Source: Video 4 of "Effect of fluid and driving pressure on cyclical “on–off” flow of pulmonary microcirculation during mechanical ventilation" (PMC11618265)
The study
The authors induce acute respiratory distress syndrome (ARDS) in anaesthetised New Zealand White rabbits by saline lung lavage, ventilate them at high or low driving pressure, and film the subpleural microcirculation in vivo through a small hole in the right chest wall, before and after intravenous saline, at end-inspiration and end-expiration.

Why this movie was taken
It is the example for low driving pressure (pressure control 15 cmH2O, PEEP 0) after fluid loading (central venous pressure 8-10 mmHg), at end-expiration. Single panel, greyscale sidestream dark field (SDF) imaging with a handheld microscope, no fluorescent marker; in SDF, red blood cells generally look dark. The field holds alveoli and the capillaries around them. Recorded at 30 frames per second, clips of 10 s; 1.1 µm per pixel, field about 0.73 x 0.55 mm. No clock or scale bar is visible in the two frames checked.

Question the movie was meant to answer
Under this ventilation and fluid condition, what do the alveoli look like at end-expiration, how many capillaries are perfused, and how does blood move through them?

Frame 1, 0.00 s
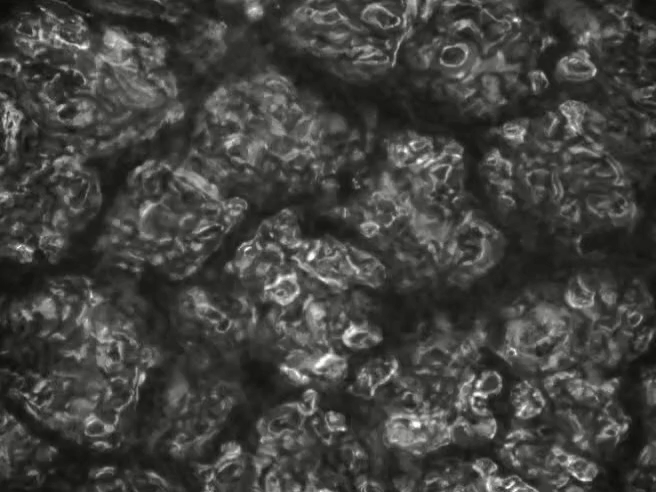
This is the outer surface of a living rabbit lung, where air-filled alveoli lie just beneath the pleura and share thin septa packed with capillaries. Blood normally spreads through this mesh as a near-continuous sheet, separated from air by a very thin barrier. Surfactant keeps alveoli open at low volume. Saline lavage has washed much of it out, so high surface tension favours collapse, especially here at end-expiration with no PEEP to hold the lung open. Low driving pressure should compress septal capillaries less during inflation, and fluid loading should raise the pressure that fills them; the movie asks how many actually carry flow.

The lung surface is divided into mottled units roughly 100-170 µm across, filled with small bright-rimmed rings and folds. Each unit could be one alveolus whose pleural wall, with its capillary mesh, is seen face-on, or a group of shrunken alveoli; the rims probably mark air-liquid or air-tissue interfaces. Aeration therefore cannot be judged from the mottling alone. Haemoglobin absorbs the illumination, so the dark bands between units, about 15-45 µm wide, are probably blood-rich borders. In other rabbit lungs, corner vessels 10-50 µm wide run along alveolar edges (PMC8320900). Fine dark channels within the units may be septal capillaries, but one still frame cannot tell moving blood from stagnant blood.

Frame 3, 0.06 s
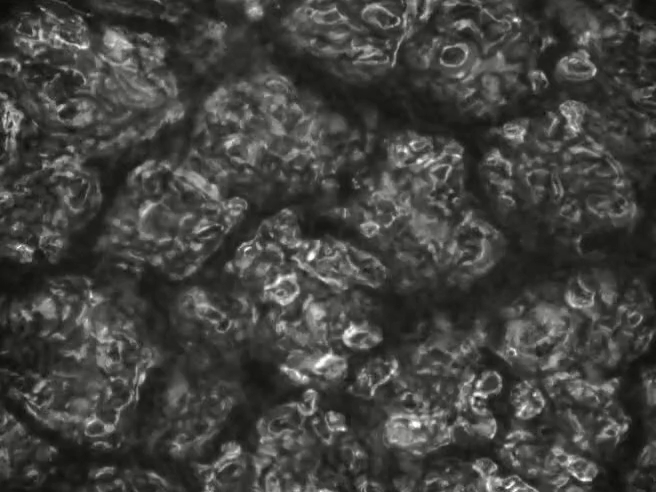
Blood is probably already moving through the septal capillaries, although the lung around it is still. The unit outlines, bright-rimmed rings and dark bands keep their shape and position over these 0.06 s, as expected of a lung resting at end-expiration, and no airspace opens or closes. So short an interval could not exclude slow collapse or drainage of fluid.

Against that still framework, the fine texture inside the units shifts in every frame. Taken over many spots, small pale and dark patches tend to step along the fine channels rather than flicker in place. Red cells absorb the light and plasma does not, so cells and plasma gaps carried by flow would produce this. The shift at any one spot is faint, and three frames do not allow a single cell to be followed, so speed and the number of perfused capillaries cannot yet be read. The wide dark bands are uniform and give no evidence of flow either way.

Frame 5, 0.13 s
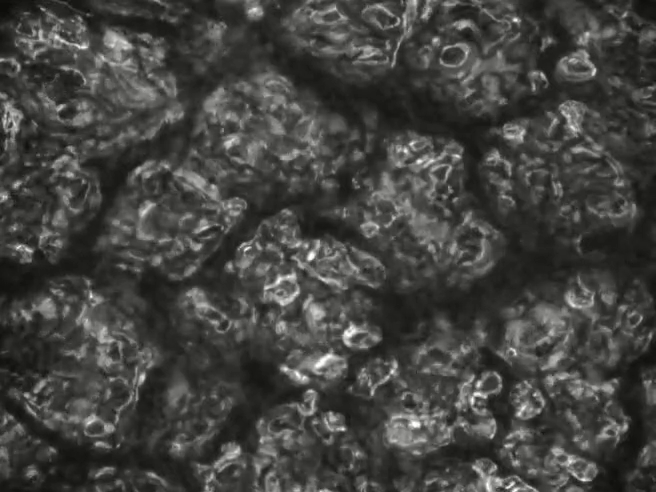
Blood appears to keep moving through the capillary mesh while the lung framework holds still. The outlines of the units, the sharp rings and folds, and the dark bands all stay in register, so no airspace visibly opens, closes or drains, as expected in the pause at end-expiration.

The fine mottling inside the units rearranges again, most noticeably in the rounded unit left of centre, where small pale patches between the folds change while the folds themselves stay put. As before, the change has a direction: across many spots the patches step along channels, and neighbouring channels carry them different ways, so tissue sliding as a whole does not explain it. Red cells and plasma gaps passing through septal capillaries would look like this. The signal at any one spot is still weak, and it gives no count of perfused capillaries. The wide dark bands reveal no moving cells.

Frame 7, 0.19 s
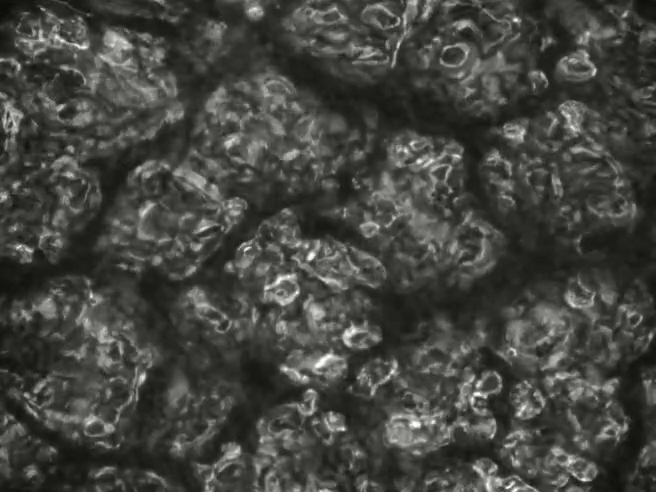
The septal capillaries probably still carry flow while the lung stays at rest. The air-space rings, folds and unit outlines hold their places, so no alveolus visibly recruits, collapses or drains.

Within the rounded, finely mottled unit left of centre, the pale patches change again while the neighbouring folds stay fixed. One patch near its lower edge goes from a thin, ragged streak to a shorter, fuller shape. A change in the blood content of the septal capillaries explains this best: red cells would darken a segment and a plasma gap would brighten it. The same directional stepping of patches along fine channels continues in units across the field, so perfusion is not limited to this one. Compression can still redraw any single faint patch, so individual cells, their speed and the number of perfused capillaries remain unread. The dark bands show no resolvable cell movement.

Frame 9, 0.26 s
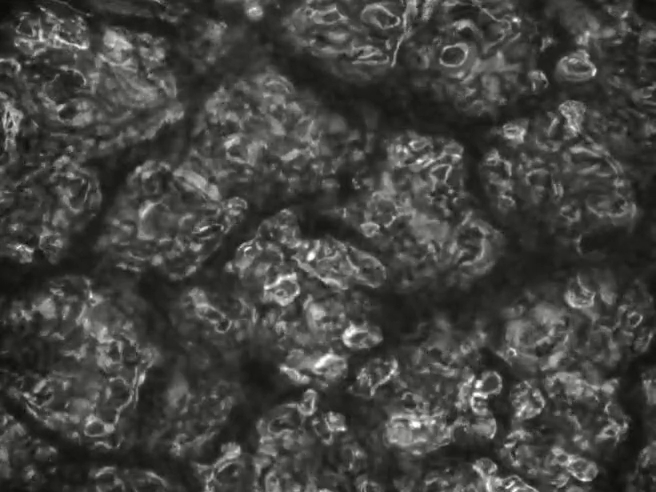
Blood movement through the capillary mesh continues while the lung stays at its end-expiratory rest, with folds, rings and unit borders holding position and no alveolus visibly opening, collapsing or draining.

The fine texture alters in both halves of the interval and more strongly in the second, in several neighbouring units at once. In both halves the patches step along channels in a consistent direction, as red cells and plasma gaps carried by flow would do. In the unit left of centre, a dark, lens-shaped gap between two bright edges becomes narrower and broken by pale flecks, while its ends stay fixed. Red cells giving way to plasma in a small septal vessel could brighten it this way, but compression can also refresh faint detail there, so this one gap is weak evidence by itself. Speed and the number of perfused capillaries still cannot be read from so few frames.

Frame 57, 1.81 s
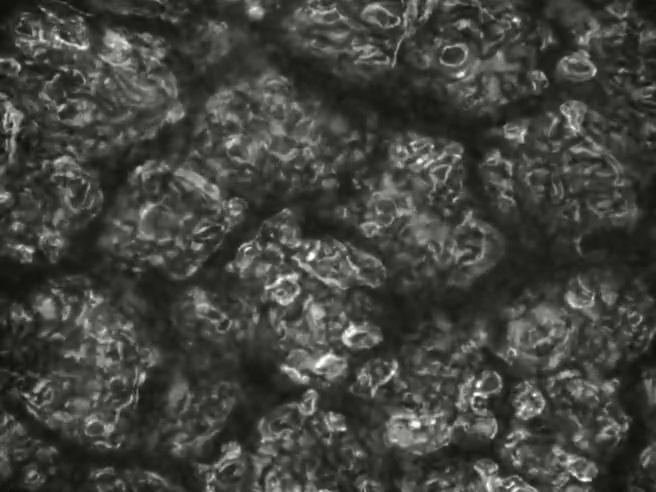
Red cells and plasma gaps keep streaming through the septal capillaries while the lung holds its end-expiratory state for another 1.5 s. In units across the field, pale and dark patches advance along fine channels in directions that differ between neighbouring channels. One clear example lies beside the small bright ring at the lower edge of the large lower-left unit, where patches move away from the ring toward the unit's interior. The wide dark bands still reveal no cell movement.

The same rings, folds and borders persist almost in place, with shifts of about 1 µm at most, and no airspace opens, closes or drains. This argues against rapid collapse or fluid clearance, although slower derecruitment remains possible. The lung does rock by roughly 0.1 µm about four times a second, probably the heartbeat transmitted to its surface at about 240 per minute.

One interface changes. Beneath the dark-centred ring in the upper right, a bright crescent grows from about 0.8 s. A shift in a pocket's liquid lining could produce it, though a small tilt or focus change could too.

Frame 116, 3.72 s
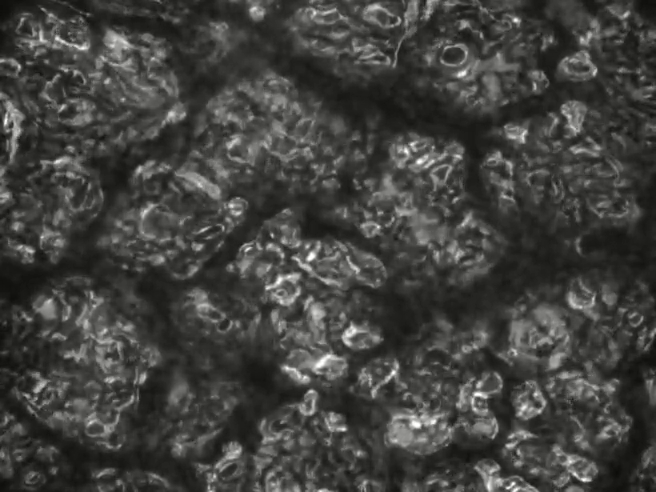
Capillary flow is now visible as single events. At about 2.4 s a pale packet, probably a plasma gap, crosses the upper part of the unit right of centre, covering about 20 µm in 0.13 s, or roughly 170 µm/s. In a microfluidic model of the alveolar mesh red cells also averaged on the order of 100 µm/s, in line with measurements in living lungs (PMC5234697). Patches continue to step along fine channels in the other units too, so flow is widespread rather than confined to this spot.

The lung as a whole stays at its end-expiratory rest, but the same unit shows a slower local change. A faint ring and the curved rim below it have broken into short flecks, while the sharp folds around them hold their places, so a general loss of focus is unlikely. The altered pattern persists over the last quarter second. Changing red-cell content in the overlying capillaries could break up these rims, and so could a shifting air-liquid interface or a partly flooded pocket. The crescent beneath the upper-right ring keeps brightening. The wide dark bands still show no resolvable cells.

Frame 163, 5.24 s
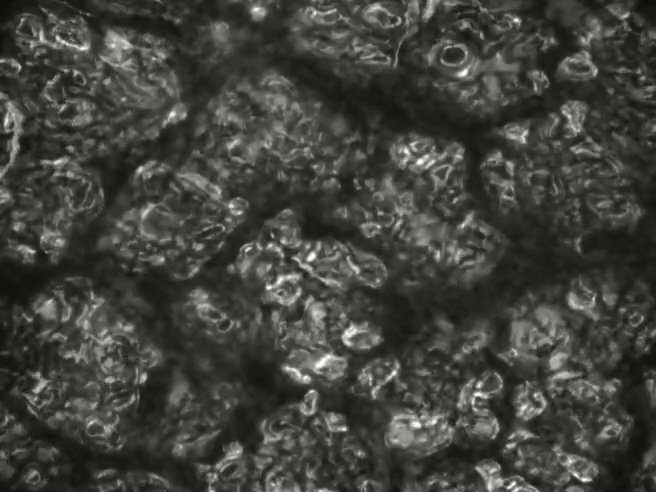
Blood keeps flowing through the alveolar mesh during the held breath. At about 4.0 s a pale packet, probably a plasma gap, runs along a fine channel beside the bright pocket low in the central unit, at a few hundred micrometres per second. In the lower-left unit, patches in the channel beside the small bright ring advance inward at roughly 90 µm/s. Speeds therefore differ between capillaries, as expected of a branching mesh.

The lung remains at end-expiration, with no sign of wider recruitment or collapse. Most sharp rings, folds and septal borders persist across this 1.5 s. They move rhythmically by only about 0.2 µm, close to four times a second, too little to see by eye and probably the transmitted heartbeat.

Slower local changes continue. In the unit right of centre, the pale patch is now crossed by oblique dark streaks, and left of centre a smooth pale plate looks narrower and more streaked. Red cells in overlying capillaries could cause both, but so could a thin liquid layer shifting or a slight focus change. The wide dark bands stay uniform, and the number of perfused capillaries remains uncounted.

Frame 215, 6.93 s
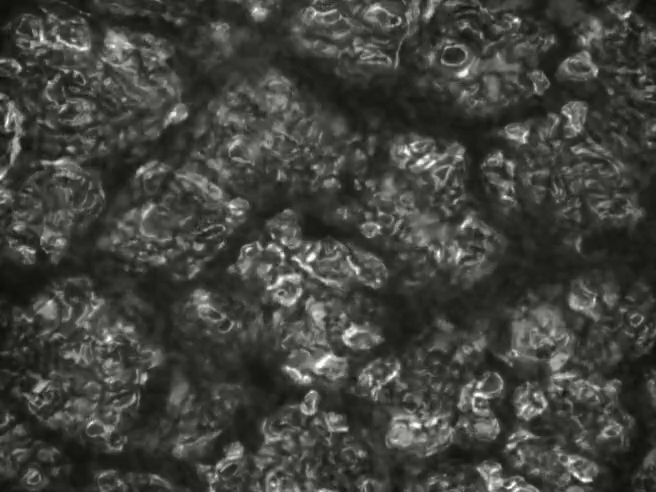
Red cells stream steadily through at least one well-resolved septal capillary. In the channel beside the small bright ring of the lower-left unit, one dark or pale patch after another moves inward at roughly 90 µm/s, with no visible stop or reversal over this 1.7 s. Elsewhere, patches also keep advancing along fine channels in every well-resolved unit. Flow looks continuous here, as expected if fluid loading keeps capillaries filled and no inflation is squeezing them, although this clip cannot test either cause.

The lung stays in the same end-expiratory state. In the central unit, the long bright fold, the ringed pocket below it and the brightest pockets lower down keep their shape and spacing, and no airspace has clearly opened, collapsed or flooded. The retained air and liquid interfaces look mechanically settled apart from a slow creep of a few micrometres. The curved fold at the left edge has become longer and brighter, and the centre of the upper-right ring is darker than at the start. The oblique streaks across the pale patch right of centre are less distinct. The dark bands remain featureless.

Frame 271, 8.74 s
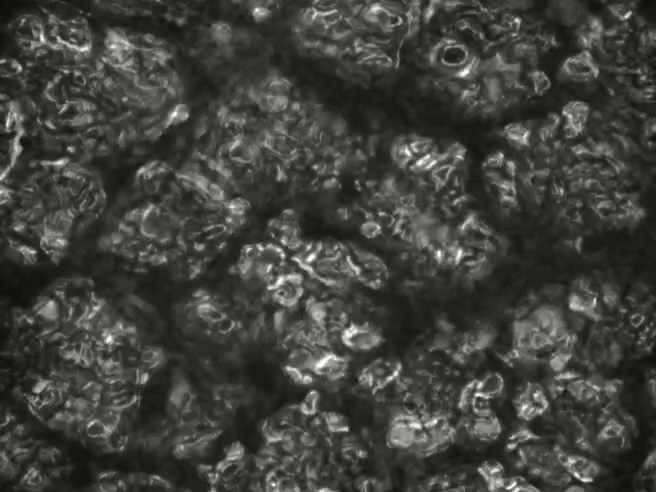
Capillary flow continues during the breath-hold. In the lower-left unit's channel, dark and pale patches still travel inward from the small bright ring at roughly 80 µm/s, and directional movement persists in the other units. With nearly nine seconds viewed, perfusion looks sustained rather than intermittent at this scale, although this does not count the capillaries or exclude single segments that are still.

The lung remains at end-expiration, with its air pockets neither emptying nor reopening. The dark-centred ring in the upper-right unit, probably a trapped air pocket, keeps its size and bright rim, and the central fold and neighbouring pockets also stay in place. Surface forces and tissue recoil therefore seem close to balance on this timescale, with no visible progressive flooding.

Two local patterns differ from 6.93 s. In the unit near the right edge, long oblique folds look more broken into flecks, and left of centre the dark middle of a small paired ring looks paler. Shifting red cells or a thin liquid film could do this, but so could compression or focus. The dark bands stay uniform.

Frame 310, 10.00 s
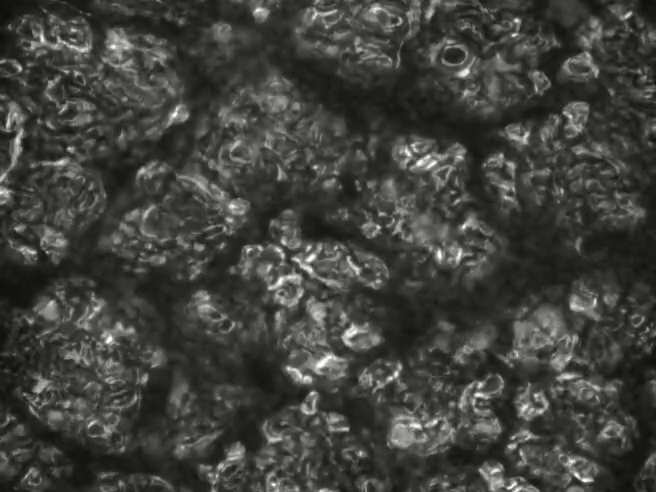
Blood is still moving through the septal mesh as the clip ends. In the lower-left channel, patches continue inward at roughly 80-90 µm/s, and directional movement goes on in the other units.

The lung surface ends with no wholesale opening, collapse or flooding. Ten seconds without visible tidal inflation suggest that the breath was held at end-expiration, although a patch receiving little air could look similar. The tissue has crept by about 2 µm overall and up to 7 µm locally, so it is close to rest but not fixed.

Small optical changes continue. Left of centre, the paired ring's middle is dark again, so its paling at 8.74 s was reversible and not a sign of flooding. In the neighbouring unit, the tissue inside the curved rim looks darker than before, and the lens-shaped gap narrows during the last quarter second while its ends stay fixed. Changing red-cell content could cause both, but so could small shifts of liquid, focus or compression.

The clip therefore shows widespread, sustained perfusion in a still lung. The number of perfused capillaries is not measured, and speed is known only for a few channels.

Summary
In a healthy lung, surfactant holds alveoli open and blood spreads through the capillary mesh in their walls. Here lavage has removed surfactant, and zero PEEP provides little support at end-expiration. From 0.00 s the subpleural lung appears as mottled units roughly 100-170 µm across, containing folds and ringed pockets and separated by dark bands. Each unit may be one alveolus with its capillary-rich wall seen face-on, or a group of shrunken alveoli.

Blood moves through this mesh throughout the clip. In every well-resolved unit, pale and dark patches step along fine channels, in directions that repeat from second to second and differ between neighbouring channels. Red cells and plasma gaps carried by flow explain this best.

No tidal inflation, wholesale collapse or recruitment occurs in 10 s, but the tissue creeps by about 2 µm overall and up to 7 µm locally, and some interfaces change lastingly. A bright crescent appears beneath the upper-right ring from about 0.8 s and persists, and a curved fold at the left edge strengthens from about 4-6 s. Compression refreshes fine texture about once a second, but this does not account for the directional movement.

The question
The movie answers this partly. Alveolar appearance at end-expiration is clear in outline: still, mottled units with small ringed pockets, and no progressive collapse. How well they are aerated is uncertain, because face-on capillary mesh and crumpled airspace look alike here.

The number of perfused capillaries is not counted. Flow is widespread, since all well-resolved units show it, but the spots examined were the most changeable ones, so this is not a density.

Flow looks continuous, without visible reversal or a general stop. A channel beside the small bright ring of the lower-left unit carries patches inward at roughly 80-90 µm/s, and single packets cross other units at about 170 µm/s near 2.4 s and a few hundred µm/s near 4.0 s. Faster capillaries could be missed at this frame rate. The authors' legend for this condition likewise describes dense perfusion with rapid, continuous flow. The clip alone cannot show the effect of fluid loading or driving pressure.

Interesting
1. The lung surface rocks by about 0.1-0.2 µm close to four times a second, in step across the field. It is probably the heartbeat, at about 240 per minute, transmitted through the tissue. Confidence in the rhythm is moderate to high, in the cause moderate. A simultaneous ECG would test it, and a faster camera could show whether capillary flow pulses with it.

2. The upper-right ring gains a lasting crescent that brightens until about 7 s, and its centre darkens from about 3.7 s. A trapped air pocket's liquid lining may be shifting as low-surfactant airspaces settle. Confidence in the change is high, in the cause low, because slow tilt or focus drift could contribute. Optical coherence tomography through a longer breath-hold could separate air from liquid.

3. The dark bands, about 15-45 µm wide, show no resolvable cell movement although the units beside them do. Their width fits corner vessels, which run along alveolar edges in rabbits at 10-50 µm (PMC8320900), and densely packed blood would look uniform; thick septa, fluid or collapsed tissue remain possible. Confidence in their width is high, in their identity low. Labelled plasma and red cells, followed by histology fixed at the same airway pressure, would distinguish these.

